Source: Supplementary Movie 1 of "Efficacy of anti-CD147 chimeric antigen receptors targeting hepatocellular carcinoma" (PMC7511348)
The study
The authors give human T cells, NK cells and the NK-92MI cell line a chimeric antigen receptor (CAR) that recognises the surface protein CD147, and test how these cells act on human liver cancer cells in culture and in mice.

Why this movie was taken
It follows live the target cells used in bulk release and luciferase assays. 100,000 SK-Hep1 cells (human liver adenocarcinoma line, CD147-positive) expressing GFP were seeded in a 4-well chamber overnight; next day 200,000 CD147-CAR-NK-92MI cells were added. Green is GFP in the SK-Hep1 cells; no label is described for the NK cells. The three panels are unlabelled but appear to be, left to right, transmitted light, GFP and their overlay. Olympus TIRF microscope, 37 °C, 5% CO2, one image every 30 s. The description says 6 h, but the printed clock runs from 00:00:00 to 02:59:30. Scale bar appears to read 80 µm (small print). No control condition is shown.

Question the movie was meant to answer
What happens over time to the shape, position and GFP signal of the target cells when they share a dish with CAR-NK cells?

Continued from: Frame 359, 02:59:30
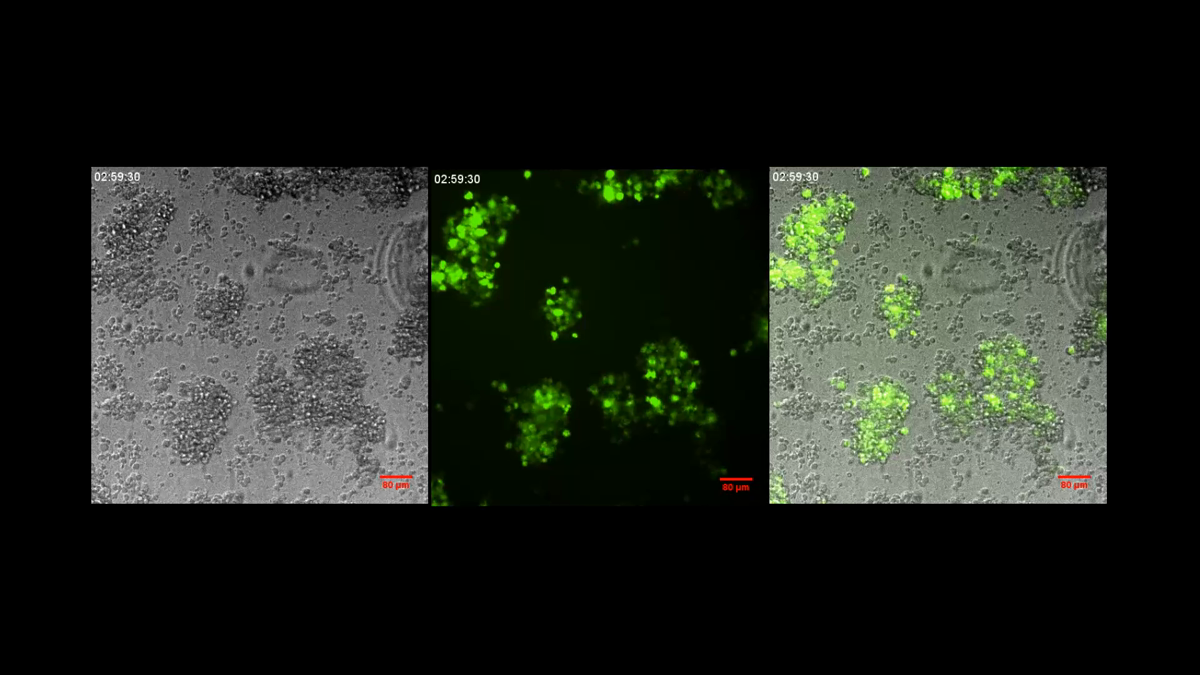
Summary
SK-Hep1 tumour cells hold a spread network together through substrate adhesions, cell contacts and actomyosin tension. NK-92MI cells can kill such targets by engaging them and releasing perforin and granzymes. Cytoplasmic GFP reports tumour-cell shape and, when its total falls in place, possible membrane rupture.

At 00:00:00 the tumour cells form a bridged network, with probable NK cells already among them. From about 00:00:30 bridges fail one after another and the cells are drawn into clumps, at tens of micrometres per minute. The largest network-wide movement falls between 00:09:00 and 00:09:30, and by 00:15:30 most of the network is compact and still bright. Slow tightening follows, and the last strained neck parts at about 00:39:00. A weak lone cell may leak from about 00:36:00; the first clear loss starts at about 01:02:30 in a cell with unlabelled cells pressed against it. From about 01:37:30 fading is plain inside the clumps. By 02:59:30 the clumps keep roughly 40–80% of the GFP they had at 45 minutes, with bright, rounded cells beside dim neighbours. Adhesion and shape therefore fail well before GFP is lost, and the losses are scattered and unsynchronised.

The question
The movie answers the question partly. It shows clearly how the targets change: spread cells lose their bridges, retract and round into separate clumps (00:00:00, 00:10:00, 00:15:30), which then stay largely in place. GFP stays high through that collapse, then becomes patchy, as comparing 01:30:00 with 02:59:30 shows, while many cells remain bright at the end. Local loss fits membrane rupture: the clumps stay equally sharp in transmitted light, and one isolated cell keeps its GFP undiminished until about 02:22:00, so focus and bleaching explain little of it, though covering by other cells may contribute. Single dim cells still need care, since one that faded at 00:53:00 came back sharp at 01:57:00. The movie does not show the cause: no synapse or individual hit is resolved, and no control separates CAR killing from natural NK killing, poor adhesion or handling.

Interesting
First, network collapse precedes clear GFP loss by over half an hour. In hepatocellular carcinoma cells, CD147 supports integrin signalling and focal adhesions (PMC4102505), so CAR binding might weaken adhesion before killing. NK-92 cells without this CAR can also make tumour cells lose adhesion rapidly (PMC11720543), and moving the dish or adding medium could too. The sequence is clear; the cause is a guess. Compare medium alone, parental NK-92MI cells, CD147-knockout targets and perforin inhibition.

Second, contact and fate go together in the few cells that can be followed. Cells that lost nearly all or most of their GFP, above the strand, above the right-hand cluster, in the open space and at the upper-left clump's tail, had unlabelled cells against them. The stranded cell had none, stayed sealed and later rejoined the mound. The open-space cell was touched for over an hour first. The sample is tiny and NK identity is assumed. Label NK cells and measure contact time, lytic-granule release and target leakage cell by cell.

Third, neighbouring tumour cells fare differently. One became ring-like by 00:59:30, kept its total GFP through 01:30:00, and failed only from about 01:44:30, surrounded by unlabelled cells. The hollow could be a vacuole, an engulfed cell or an overlying NK cell, and the delay could reflect repeated hits, CD147 level or membrane repair. I am fairly sure of the heterogeneity, unsure of its cause. Image in 3D with a death dye, caspase reporter and CD147 staining.

